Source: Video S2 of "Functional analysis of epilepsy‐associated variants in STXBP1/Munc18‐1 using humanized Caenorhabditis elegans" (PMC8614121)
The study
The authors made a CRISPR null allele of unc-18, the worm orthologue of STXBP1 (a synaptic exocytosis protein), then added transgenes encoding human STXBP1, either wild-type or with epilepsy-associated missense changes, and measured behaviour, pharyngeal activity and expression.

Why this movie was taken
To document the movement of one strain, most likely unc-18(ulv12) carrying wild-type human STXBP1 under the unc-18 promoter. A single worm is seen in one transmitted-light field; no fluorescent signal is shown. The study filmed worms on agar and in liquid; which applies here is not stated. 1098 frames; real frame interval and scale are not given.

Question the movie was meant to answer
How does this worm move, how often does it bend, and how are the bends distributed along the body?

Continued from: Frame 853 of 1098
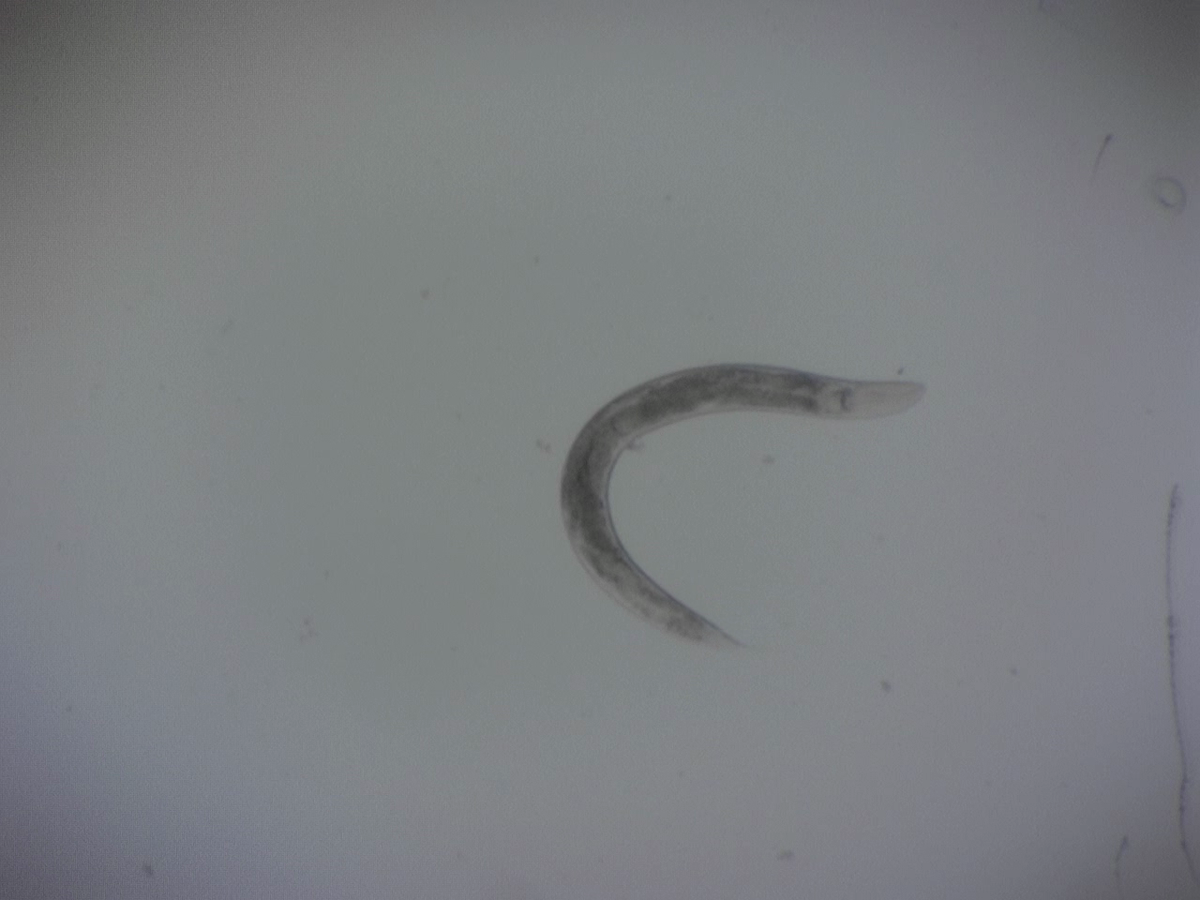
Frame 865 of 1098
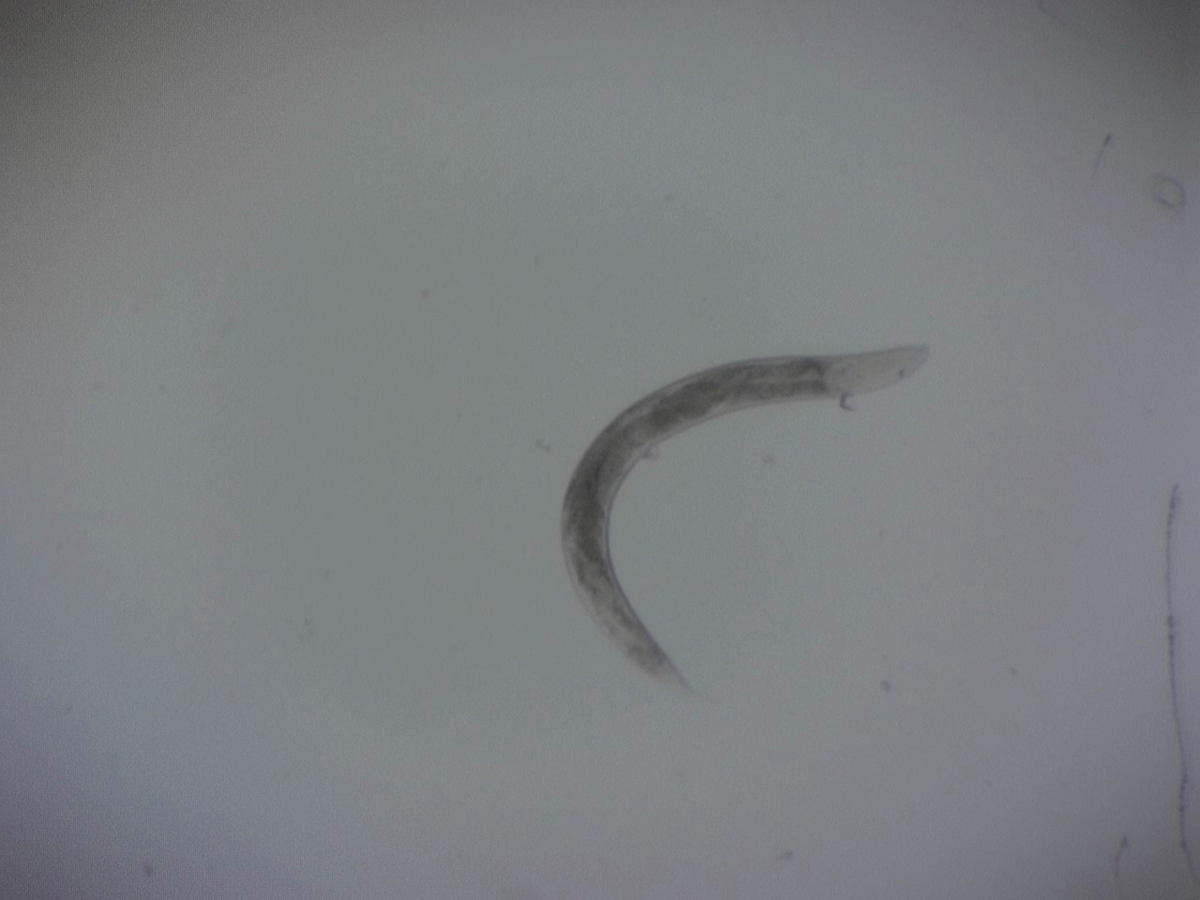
The worm is opening its C from both ends, so mid-body muscle on the concave side is letting go while its bend keeps the original sign. The tail swings outward by about 15° fairly steadily. The head and anterior trunk together turn out by about 10°, slowly at first and faster late. Curvature fades around the projection and persists mainly behind it, as in the first release.

If the concave side is ventral, declining VB drive with VD-released GABA would relax it from front to back, and cuticle recoil could supply much of the opening. The small head counter-bend persists without clearly spreading into the trunk, so a dorsal DB wave isn't shown. The first release faded into a pause; whether this one does too is untested.

The dark mark at the pharynx-intestine junction stays put as the body slides off it, so it is debris rather than pharyngeal anatomy.

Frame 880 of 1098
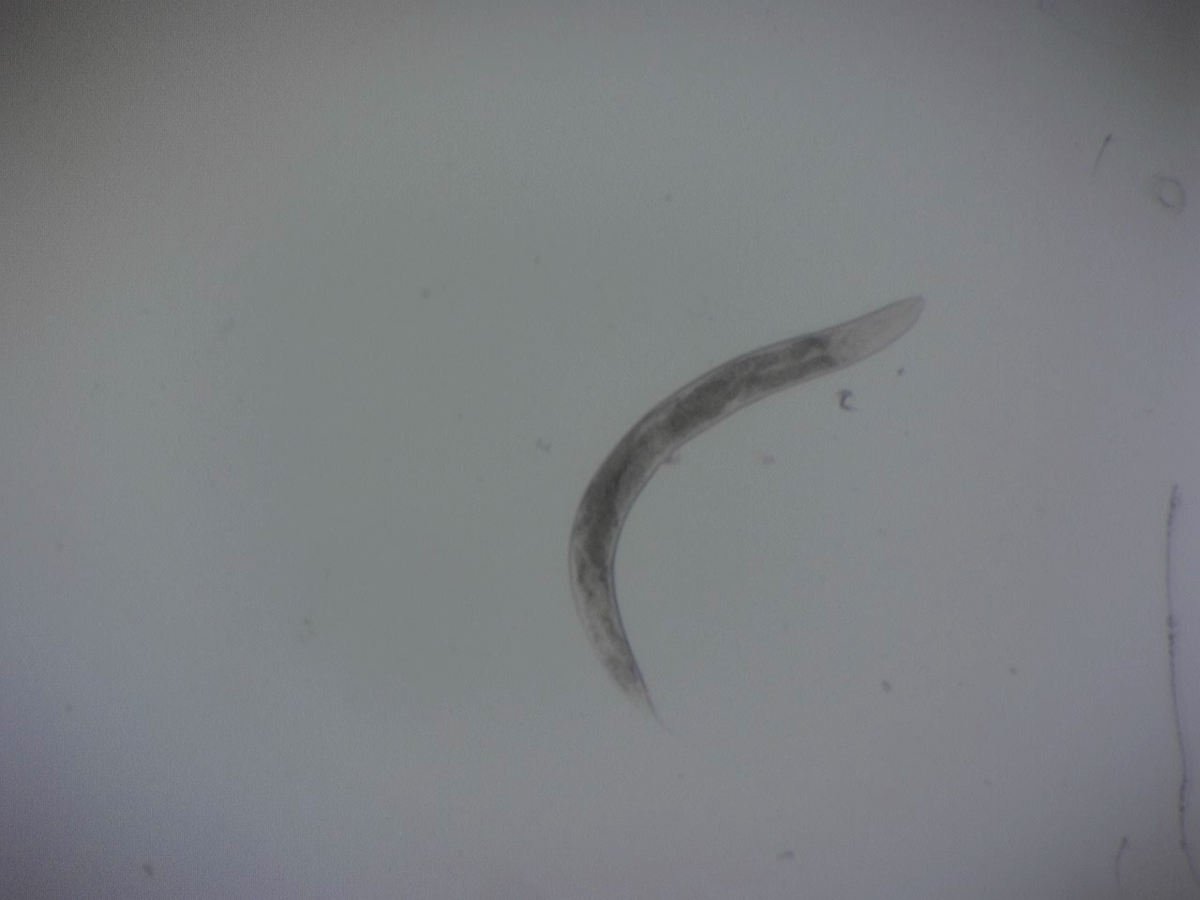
The worm keeps releasing its C, with muscle on the concave side still lengthening around and behind the projection. The head and anterior trunk swing outward together by about 10° and the tail by about 15°, both steadily with only slight slowing, while mid-body shifts toward the concave side as the body unbends. Curvature keeps its original sign and is increasingly confined behind the projection, repeating the pattern of the first release.

If that side is ventral, falling VA/VB drive is probably letting cuticle recoil reopen the body, with VD-released GABA perhaps helping. The head's slight counter-curve neither deepens nor clearly spreads into the trunk: the pharynx is largely carried by the trunk rather than turning on its own. That fits relaxation better than a dorsal DB wave, although weak dorsal contraction can't be excluded. The posterior body still hasn't reversed, so this second stroke also remains one-sided so far.

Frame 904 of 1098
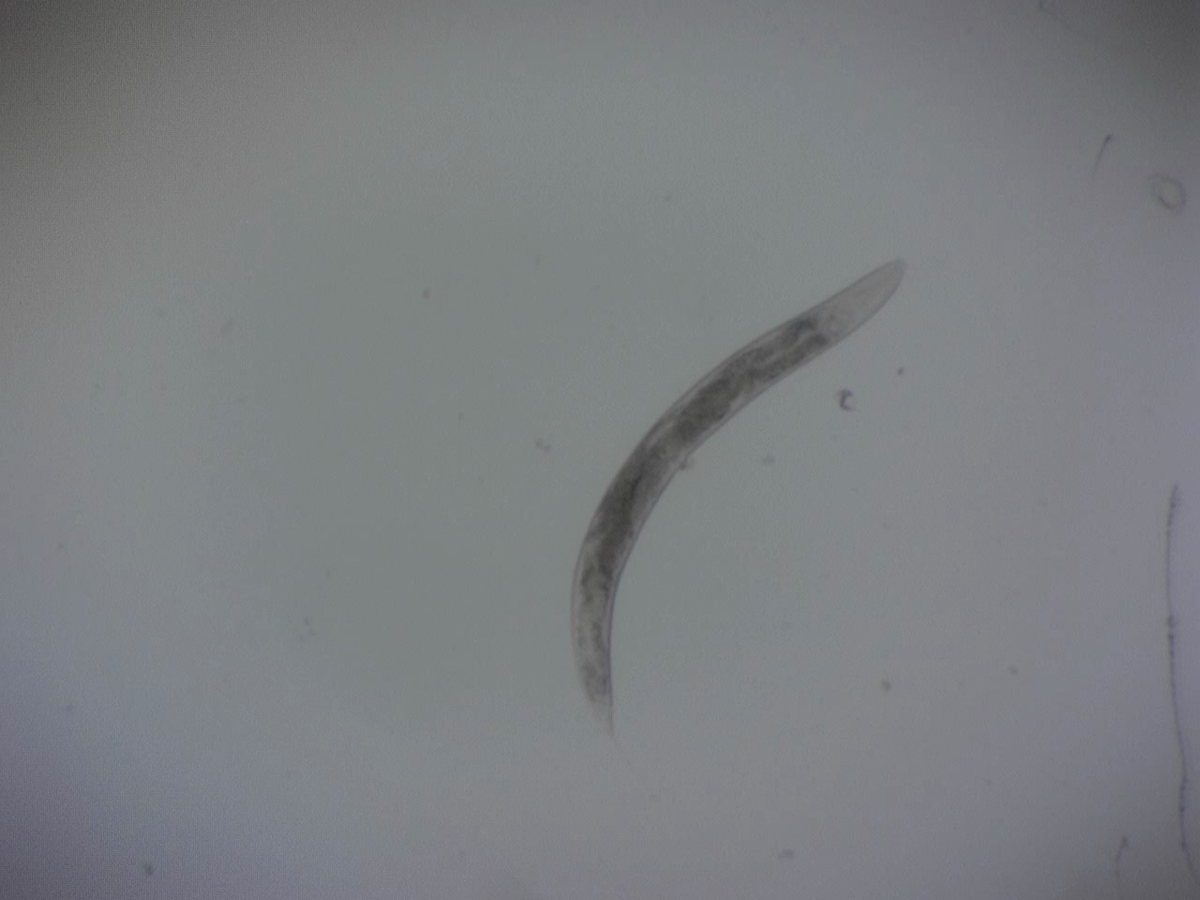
The worm is still letting its C open, but more slowly: the head and anterior trunk turn out by about 10° and the tail by nearly 20°, over an interval more than half again as long as the last. Opening is quickest early, especially at the head. Mid-body keeps shifting toward the concave side past stationary specks, while the remaining bend stays behind the projection, shallower and with its original sign.

A return that slows as the body straightens fits a spring losing tension against drag: cuticle and stretched muscle recoil as VA/VB drive fades, if that side is ventral. Slow muscle relaxation could set the same pace, and a weak dorsal DB/VD contribution remains possible. The head's faint counter-curve is simply carried along, so no dorsal wave follows it.

Both strokes therefore share an active, same-side bend and a slower, front-to-back release. Whether another pause follows is still untested.

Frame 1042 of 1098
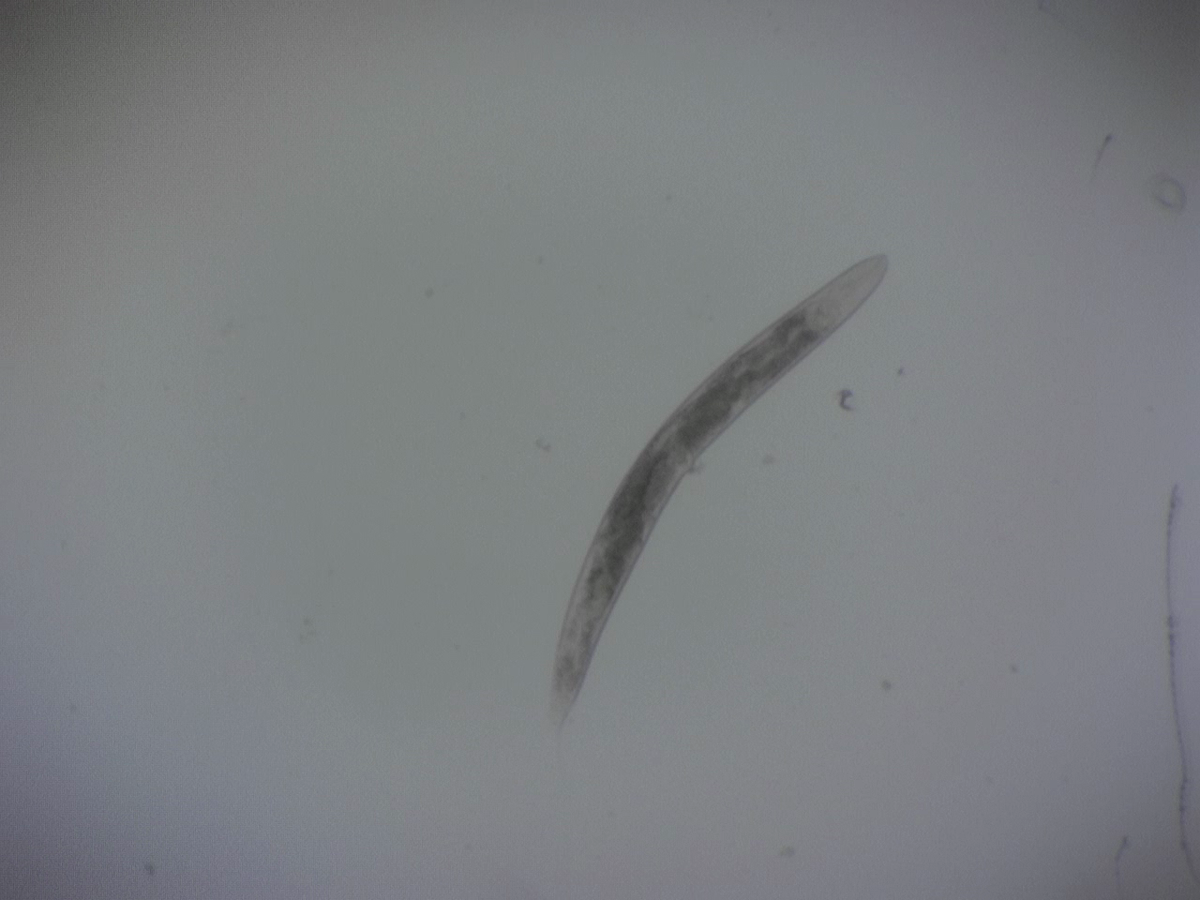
The worm finishes releasing its second stroke and pauses again: no counter-bend follows, so this stroke also stays one-sided. The tail end swings outward by roughly 20°, mostly early, while the anterior half turns only about 5°. For about the last two-thirds of the interval, the body is essentially still.

As before, fading VA/VB drive and cuticle recoil are enough to explain the slowing return, if the concave side is ventral. The head's slight counter-curve fades without passing backward, giving no sign of a dorsal DB wave.

Unlike in the first pause, a shallow bend of about 25° remains around and behind the projection. Because it holds steady, residual ventral muscle tone probably balances the recoil, although friction against a surface could also hold it.

The animal's output is therefore repeated single-sided strokes separated by rests, not continuous thrashing or crawling waves. That suggests poor rescue or the null strain if this is a swimming assay, but it doesn't identify the genotype.

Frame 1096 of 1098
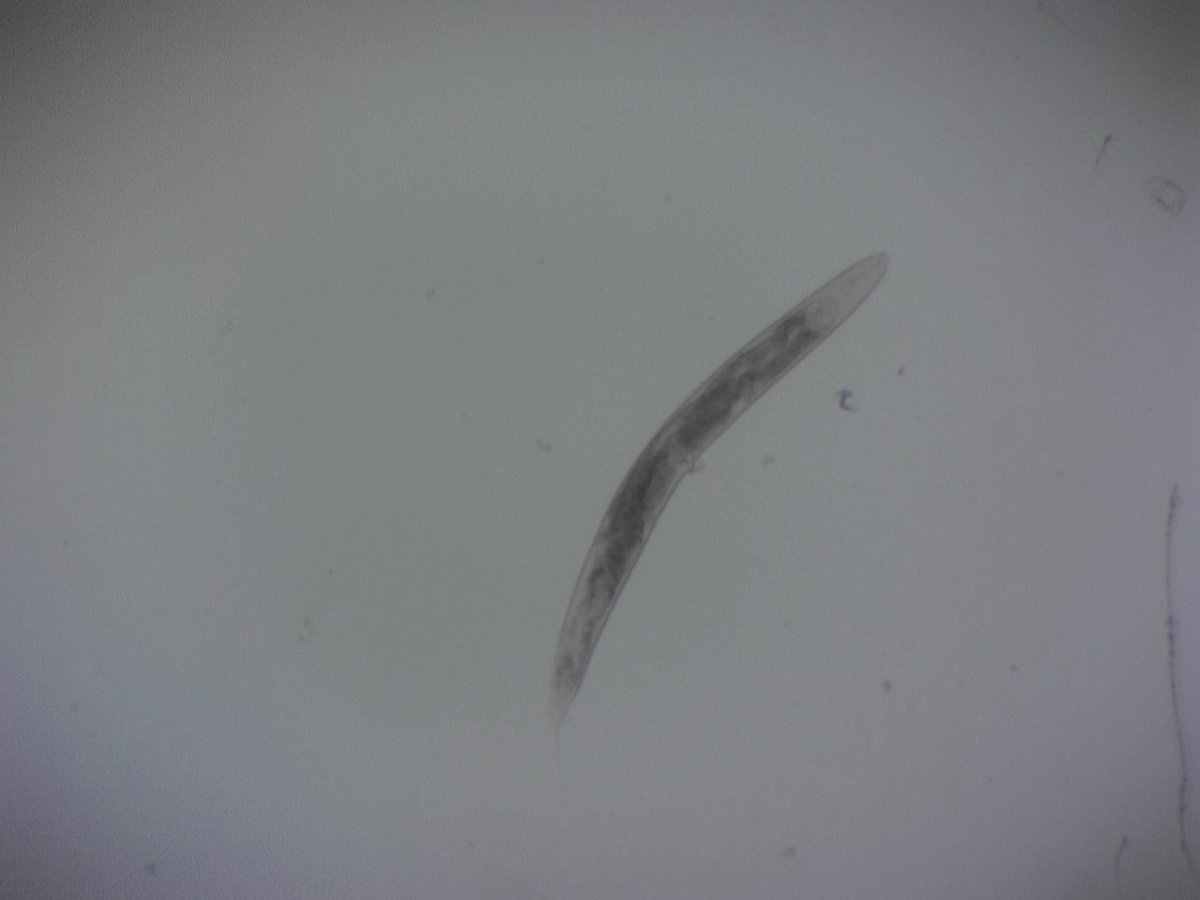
The worm stays at rest to the end of the movie, holding its shallow bend around and behind the projection; head, trunk and tail move no more than frame-to-frame jitter. With no further straightening, body wall muscle tension, cuticle stiffness and any friction against a surface must be in balance. I leaned too far toward residual ventral tone last time, because stillness alone can't separate active tone from a bend held passively.

Across the movie, this animal made only two large strokes, both toward the projection's side. Each began or was already present at mid-body, then recruited the neck, merged into a C and released from the head backward, while the tail was mostly carried along. Motor circuits can therefore still drive strong contraction, presumably through vesicle release, but rarely, and without sustained dorsal-ventral alternation. This resembles severe loss of UNC-18 function more than effective rescue, although assay conditions and a single animal leave the genotype unproven.

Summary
*C. elegans* bends when motor neurons excite body wall muscle on one side and inhibit the other; both signals need synaptic vesicle fusion, normally supported by UNC-18. This worm made two large strokes separated by a long rest. The first was under way at frame 1: mid-body muscle tightened by frame 13, the neck joined by frame 28, and the bends merged into a deep C near frame 52 before the head turned outward by frame 103. Release ran from head to tail, leaving a shallow S at frame 151, then a nearly straight body from roughly frame 220. After little movement until about frame 670, mid-body bent abruptly toward the same side (682–697). A neck bend began at the head near frame 741 and travelled back to merge with it by 793–805, forming a C tighter than the first. The head began to turn out soon after 810, release reached the tail by 853 and slowed after 880; a shallow bend persisted from about 950 to the end. Motor drive and muscle therefore still work, presumably through vesicle release, but output is sparse and a full alternating cycle never appears.

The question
Partly answered. The worm moves by slow, isolated bends toward the projection's side, gaining little ground. It makes two large strokes in 1098 frames (about 366 distinct); without the real frame interval, this gives no rate per minute. Bending concentrates around and just behind the projection (frames 1, 13, 697), then in the neck (28, 778), and the neck bend runs back through the anterior trunk into the mid-body bend (793, 805). The tail is mostly carried along. Brief head counter-bends (103, 853) and a shallow S (151), whose counter-curve of about 12° fades as it spreads back, are the only opposite curvature. Fine specks drift slowly together past the worm while larger ones stay fixed, so it probably lies in a liquid layer. In liquid, wild-type worms thrash about 120 times a minute, and unc-18 mutants are severely slowed but not always motionless (PMC7606450). In other, unlabelled files of the set some worms move throughout while others hardly move, and this one is nearer the second group. That looks more like severe UNC-18 loss than effective rescue, but one worm in an unstated assay cannot identify the strain.

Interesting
1. Both strokes go toward the projection's side. It lies just behind the middle of the body and rolls in and out of the outline, as a vulva would; if it is one, ventral drive may dominate, or dorsal excitation may fail more readily. Confidence is low with two events. Score more animals with dorsal-ventral markers and image calcium in both muscle sides.

2. Mid-body curvature precedes neck curvature, clearly in the second stroke (682–778); the first had already begun at frame 1. The neck bend is then itself a head-to-tail wave. Cord circuits may start bends without the head, as they can when the head is silenced (PMC5780042), with coupling joining the zones later. Confidence is moderate for the order, low for the mechanism. Image calcium in head and cord motor neurons, or silence head motor neurons optogenetically.

3. Rare strokes are still deep and smooth, with a long rest between them. Sparse command or motor neuron firing might limit movement more than muscle strength, although weak release could also require unusual summation. Confidence is moderate for the pattern, low for the cause. Activate cholinergic neurons with channelrhodopsin during rests, record muscle currents, and compare aldicarb with levamisole responses across null, rescued and wild-type worms.

